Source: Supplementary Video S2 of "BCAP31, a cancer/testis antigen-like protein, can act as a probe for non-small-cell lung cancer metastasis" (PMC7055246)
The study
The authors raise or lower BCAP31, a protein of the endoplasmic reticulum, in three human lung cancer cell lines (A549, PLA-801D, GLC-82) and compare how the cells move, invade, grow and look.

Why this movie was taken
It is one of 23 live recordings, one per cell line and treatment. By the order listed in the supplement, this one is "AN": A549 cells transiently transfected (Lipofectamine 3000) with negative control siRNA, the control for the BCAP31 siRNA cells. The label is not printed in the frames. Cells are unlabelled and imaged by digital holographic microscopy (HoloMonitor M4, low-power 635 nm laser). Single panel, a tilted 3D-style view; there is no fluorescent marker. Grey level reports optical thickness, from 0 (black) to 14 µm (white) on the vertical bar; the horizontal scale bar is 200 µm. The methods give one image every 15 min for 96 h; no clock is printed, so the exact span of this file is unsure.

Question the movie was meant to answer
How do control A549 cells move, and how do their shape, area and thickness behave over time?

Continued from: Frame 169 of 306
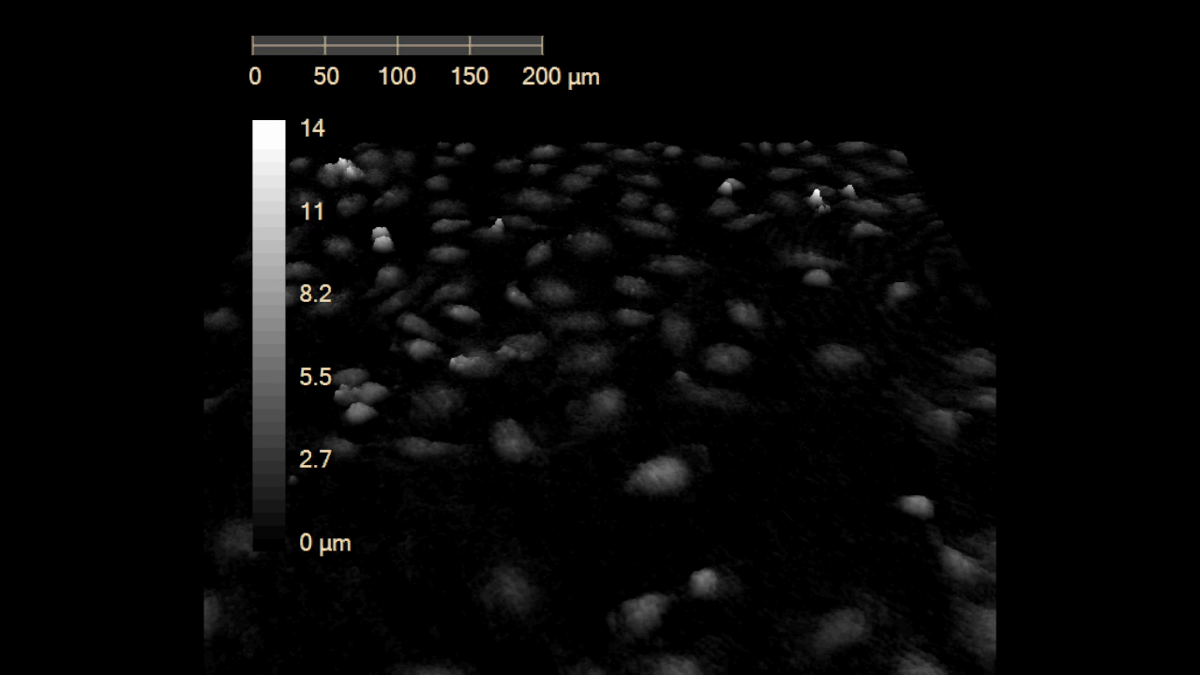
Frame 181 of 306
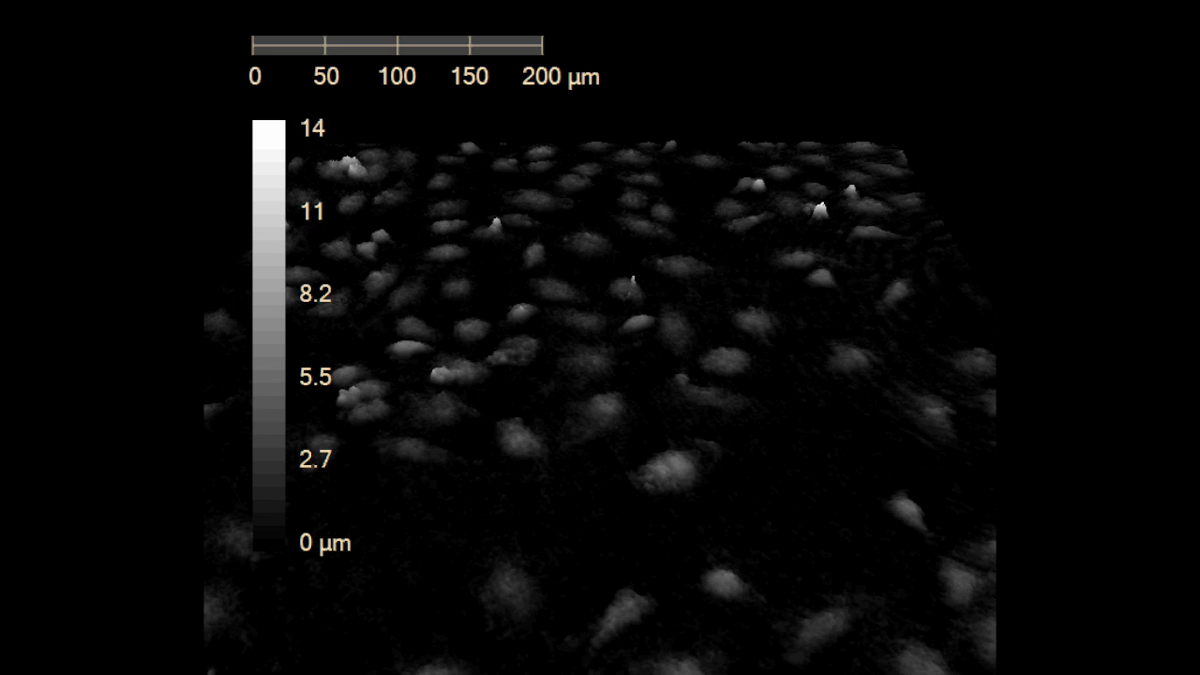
No new rounding is clear, and recent daughters re-spread, regain polarity and move apart. The two stacked bodies in the patch become lower, separate cells, as expected when cortical tension falls and adhesions re-form. In the foreground, the compact sister now broadens and shifts away, while the other narrows into a wedge with a long tapered end. Its sister was therefore late to spread rather than permanently compact. The compact right-margin daughter also stretches and tapers, consistent with renewed front–rear polarity, although travel is still short.

The thick far body that becomes two adjacent bodies is not dividing anew. It is the pair from the far central division at frame 157: the sisters overlap along the tilted line of sight, then separate into view. One is still thicker than the other, so they too are re-spreading unequally. A sharp spike on one patch cell is probably a phase error rather than real thickening.

The farther foreground cell keeps its faint outer arc, and its body shifts slightly toward it, as a cell pulling itself behind a lamella would. Separate cells now cover about 16% of the once-bare area, still without a collective front.

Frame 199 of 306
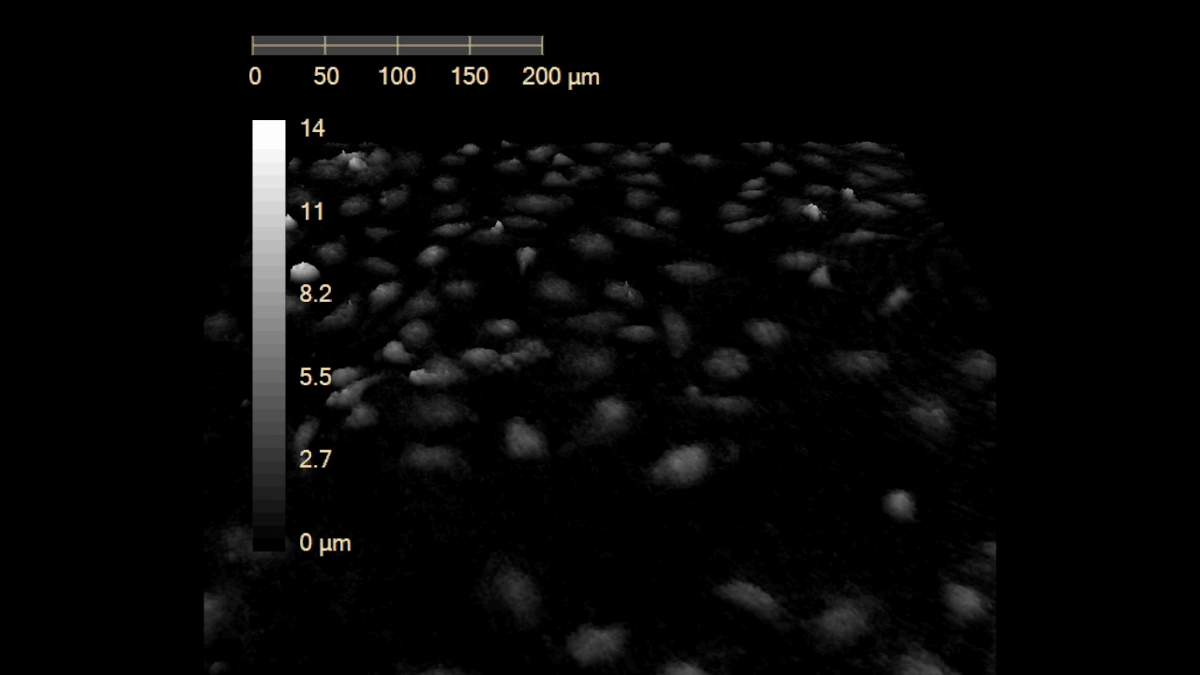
The control cells mainly reshape and shift locally while cycling continues more sparsely. At the far left, a low cell becomes a smooth, much thicker dome in the last recorded step, most likely mitotic rounding, though it has not cleaved. The far sisters of the earlier central division are now both low and lie side by side, so the slower one has finally spread.

The foreground daughters keep separating but change axis: the wedge-shaped one withdraws its tapered end and broadens, while its sister stretches out. Front–rear polarity therefore seems short-lived. The right-margin daughter also pulls in its taper and becomes compact; early rounding is possible, but tail retraction alone would suffice. Within the patch, one cell crawls against a knobbly neighbour, and another at the left border extends a long, thin process.

The farther foreground cell's body moves toward its arc by about a third of its width as the arc fades, consistent with a lamella being overtaken or withdrawn. The patch cell's spike vanishes within one recorded step, supporting phase error.

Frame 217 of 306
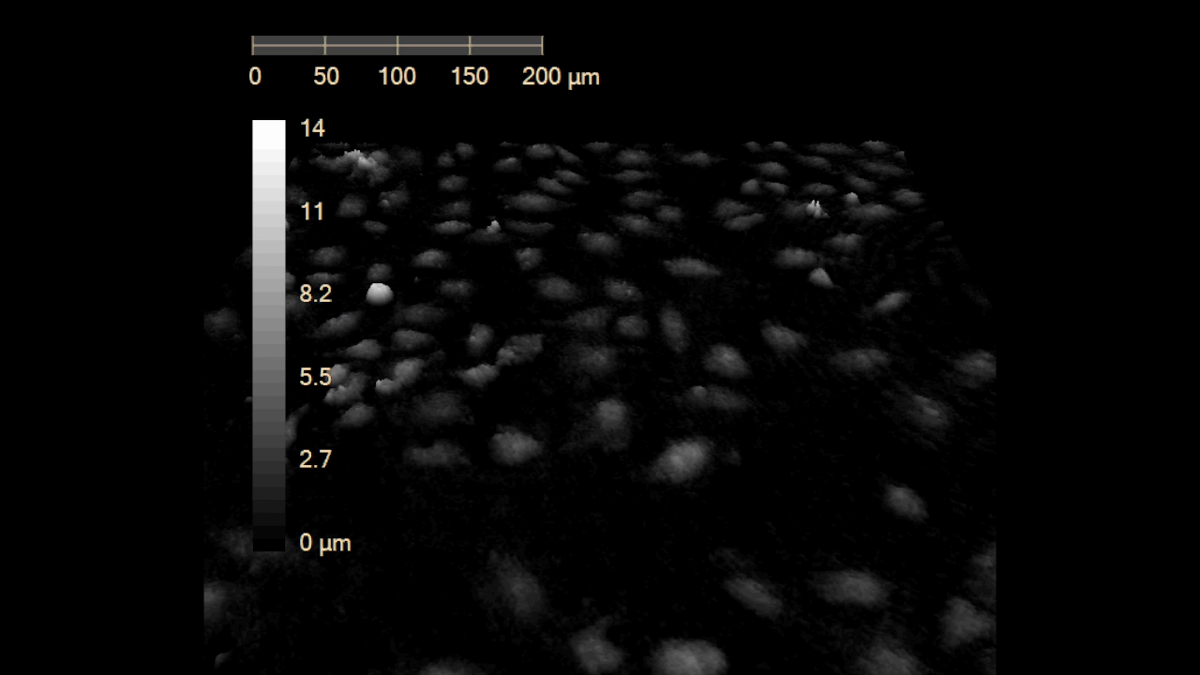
The control population keeps proliferating, with one cell finishing mitosis as a neighbour enters it. The far-left dome cleaves into two compact bodies in the next recorded image, then low cells replace them, confirming it was mitotic and fitting rapid adhesion rebuilding as cortical tension falls. In that same step a moderately thick, oval cell just beside them rounds into a smooth, tall dome. It stays round into the following image, becoming more compact without cleaving, probably in metaphase while chromosomes align.

Interphase cells mostly remodel in place. The compact right-margin daughter lowers and elongates without dividing, so tail retraction fits better than my suggestion of early rounding. The long process at the patch's left border is no longer distinct, and a tapered cell deeper in the patch withdraws its point, so these protrusions are short-lived. A patch cell turns and shifts toward the knobbly neighbour.

A jagged far cell spikes, then breaks into several peaks, again favouring phase error. The once-bare area is now sparsely occupied: separate cells cover about 17% of it, against about 26% elsewhere.

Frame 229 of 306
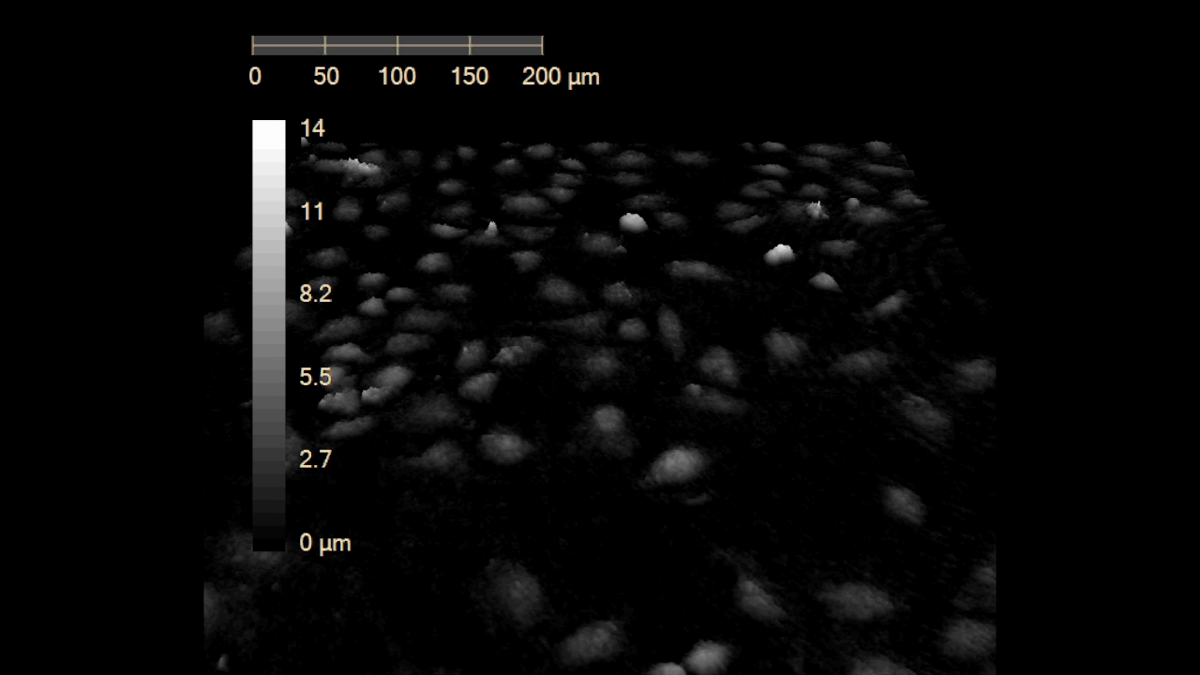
The control population shows a fresh burst of mitosis, with four cells at different stages. The far-left dome that I had placed in metaphase cleaves into two touching, compact balls in the next recorded image. One image later they are lower mounds, drawn slightly apart, so cortical tension has probably fallen and adhesions are re-forming. At the near edge of the field, a broad foreground cell rounds up and is already two bodies by the following image, a full rounding-to-cleavage sequence.

A moderately thick cell at the far right rounds in the same step but stays tall for two images. It is now lumpy without a certain furrow, so it may be in metaphase or starting to cleave. A far central cell has only just become a smooth dome, probably entering mitosis.

In the patch, the cell pressed against the knobbly neighbour pulls away and turns, again suggesting weak contacts. The thick cell facing the once-bare area gains a faint arc on its near side, a possible lamella or phase artefact. Its body barely moves, and the scattered cells in that area do not join into a front.

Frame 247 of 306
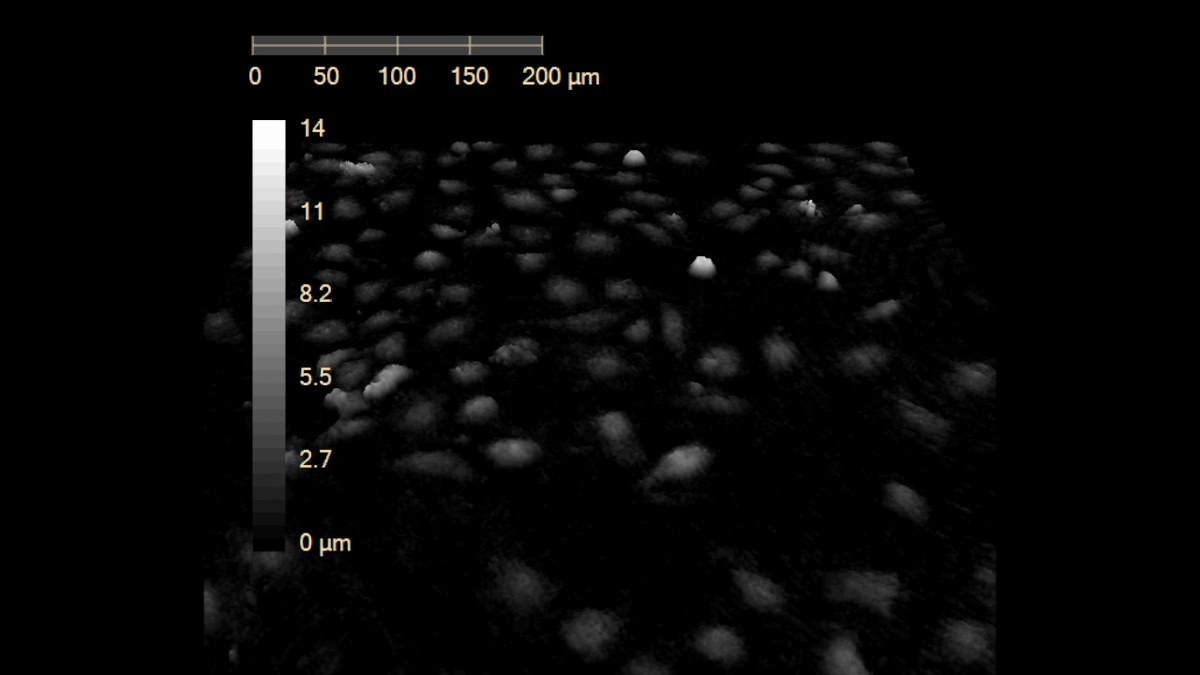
The control population keeps dividing: two mitoses finish as two more cells round up. The far central dome splits in one recorded step into two compact balls, and one image later low, elongated cells take their place, so it was mitotic and its daughters re-spread quickly. The lumpy far-right dome also gives way to two lower bodies, settling my doubt about cleavage. The foreground daughters flatten and draw apart, presumably as cortical tension falls and adhesions re-form.

Just beyond the patch, a long, low cell becomes a thick oval, then a taller, more compact dome in the next image. Rounding that continues over two steps fits progressive adhesion loss and rising cortical tension before metaphase. A far-edge cell has only just rounded and is probably entering mitosis.

The thick cell facing the once-bare area tapers at one end as its faint arc becomes less distinct, so a sustained lamella remains unproven. A neighbour at the patch border stretches into a thin spindle. The cells in the once-bare area stay separate, with clear substrate still around them.

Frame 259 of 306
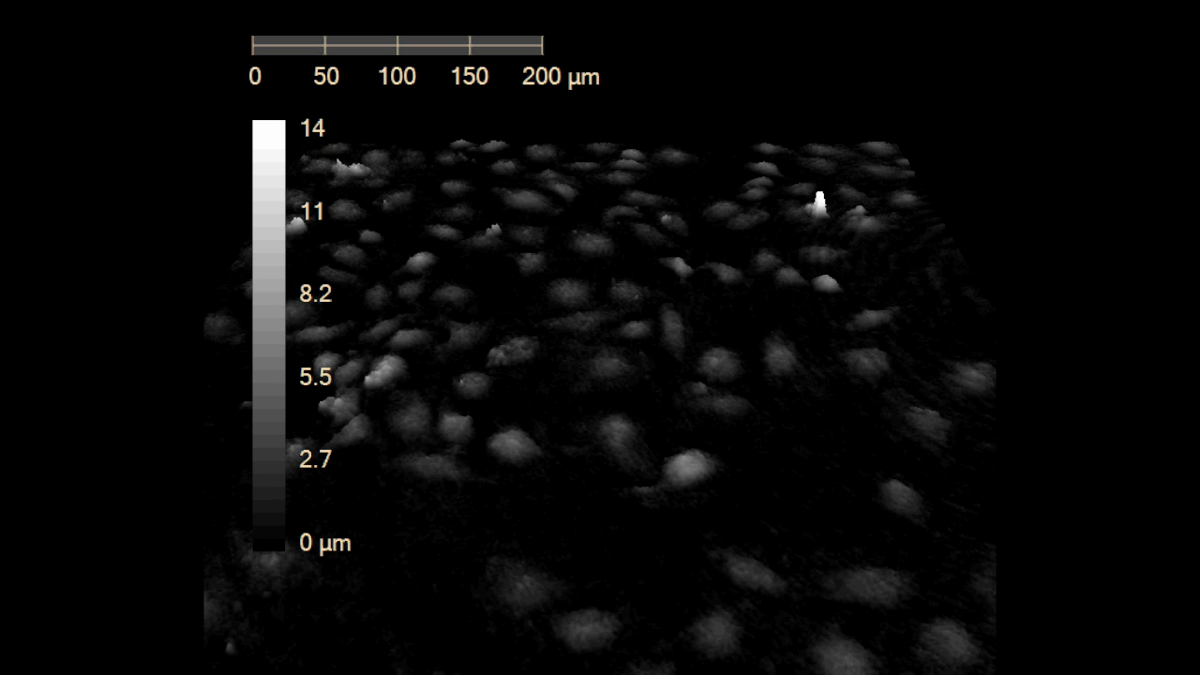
Both control cells that had rounded have now divided, and no new rounding is clear. The dome just beyond the patch becomes two bodies in one recorded step. They are already well apart, one still compact and the other lower, with a faint low link between them that could be an intercellular bridge. Both are lower one image later, as expected when cortical tension falls and adhesions re-form. The far-edge dome splits into two stacked bodies in the same step, then flattens, confirming that it was mitotic.

Within the patch, a mound-shaped cell stretches into a wedge, then becomes compact again closer to its neighbour: a short crawling cycle of protrusion followed by probable myosin-driven contraction. The thick cell facing the once-bare area rounds up its body but keeps a thin tail on one side. This may be rear retraction or early mitotic rounding. The jagged far cell shoots up into a narrow peak in one step, which again favours phase error. Separate cells still hold the once-bare area without merging into a sheet.

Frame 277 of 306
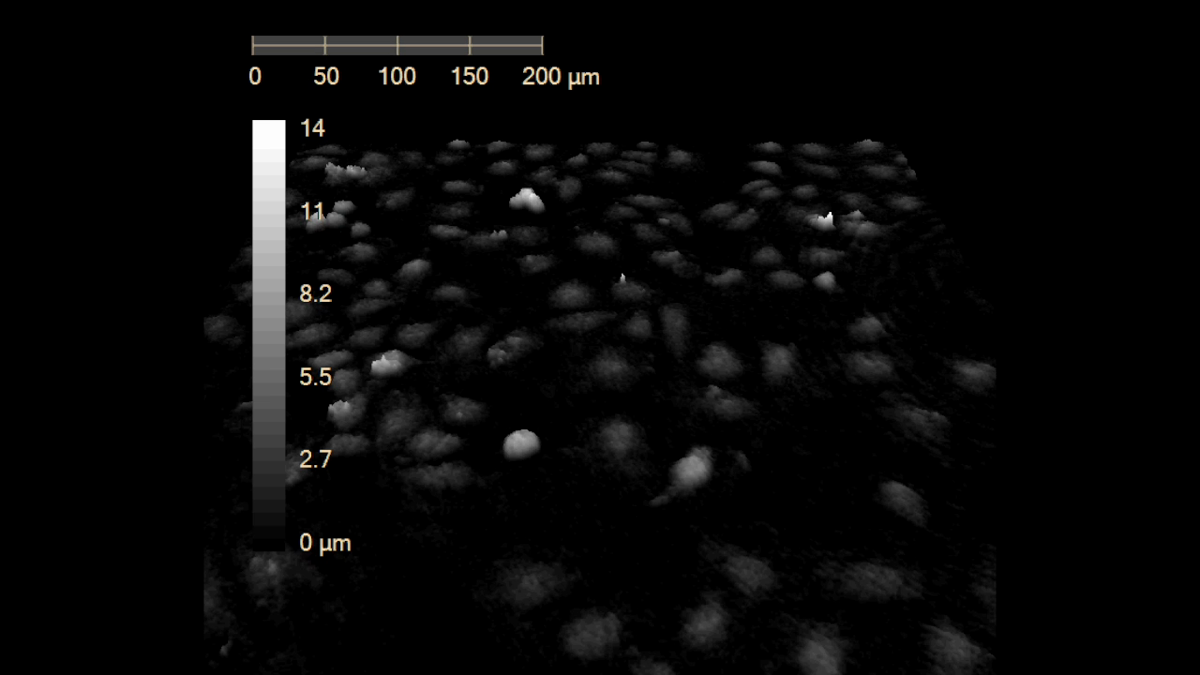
The control population enters another round of division, with three cells at different mitotic stages. At the far left, a moderately thick oval cell becomes a tall dome in one recorded step, then two lower, compact bodies, most likely daughters, though thick neighbours crowd them. A broad, low far central cell also rounds in one step and is now lobed, suggesting that the actomyosin ring has begun to constrict. At the patch's near border, a cell that had stayed moderately thick has just become a smooth, compact dome. It is probably entering mitosis, as cortical tension rises and adhesions loosen.

The thick cell facing the bare area stretches into a wedge and keeps a shorter tail, so migration-type remodelling now fits better than early mitotic rounding. A faint arc reappears opposite the tail, where a leading lamella would lie, but the body barely advances. In the patch, one mound flattens and broadens as a neighbour shifts closer. The jagged far cell's peak collapses, again supporting phase error.

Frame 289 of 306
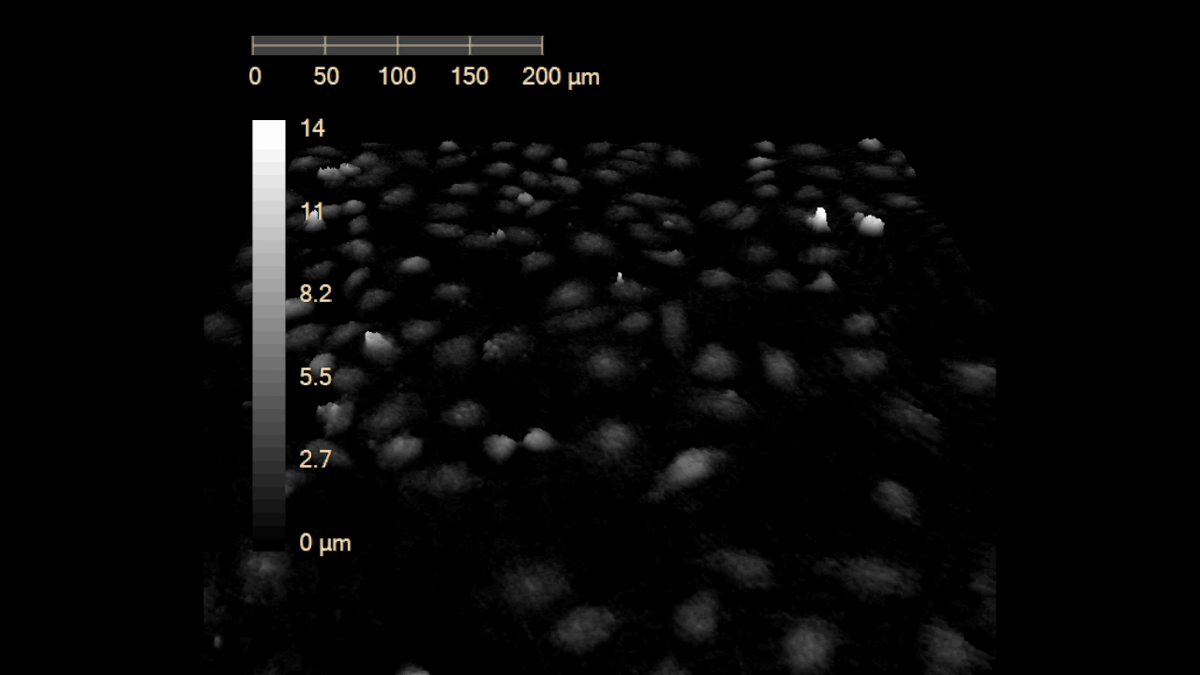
Two divisions finish, and one more control cell probably rounds up. The dome at the patch's near border first grows taller and more compact, reaching about 13 µm, as rising cortical tension would produce. In the next recorded image it has become two separate bodies, confirming that it was mitotic. Their tapered ends face each other across a thin link, probably an intercellular bridge awaiting abscission, the final cut between daughters. The lobed far central cell gives way in one step to lower bodies that then move apart, one still compact and the other flatter, so re-spreading is again unequal.

At the far right, a low cell abruptly becomes thick and bright in the last step. Mitotic rounding is likely, but its uneven top and the spiking jagged cell beside it leave phase error possible.

The thick cell facing the once-bare area lowers and spreads from its compact state, its narrow tail merging into a broad wedge. Its opposite end now reaches toward where the faint arc lay, which modestly supports a leading lamella. Around it the cells in that area remain spaced apart rather than forming a front.

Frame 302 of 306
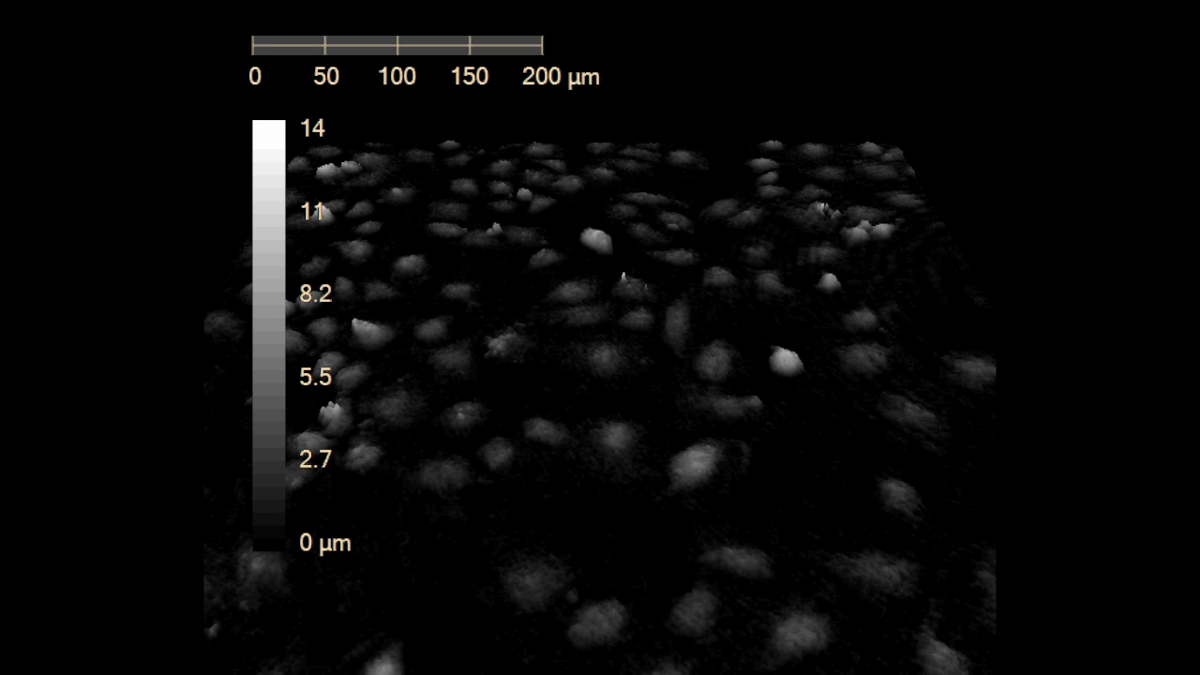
The control cells are still cycling near the end of the recording: two divisions resolve and two cells newly round up. The abruptly thick far-right cell becomes two lower, adjacent bodies in the next recorded image, so mitosis now fits better than phase error. The jagged cell beside it merely loses its spike.

The daughters at the patch's near border lower and move apart, and their link is no longer visible. The bridge has either been cut or thinned below detection. In the last step, a low far central cell and a tapered cell in the once-bare area both become smooth, thick domes, as rising cortical tension and loosened adhesions would produce; neither has cleaved.

The thick cell facing the once-bare area draws in its tail and shortens to an oval, probably through myosin contraction. A faint arc returns on its open side, perhaps a new lamella, but the body hardly advances. That area is no longer empty: separate cells cover about 20% of it, against about 4% at the start and 27% elsewhere now. These cells fill space by individual movement and repeated division, without a collective front.

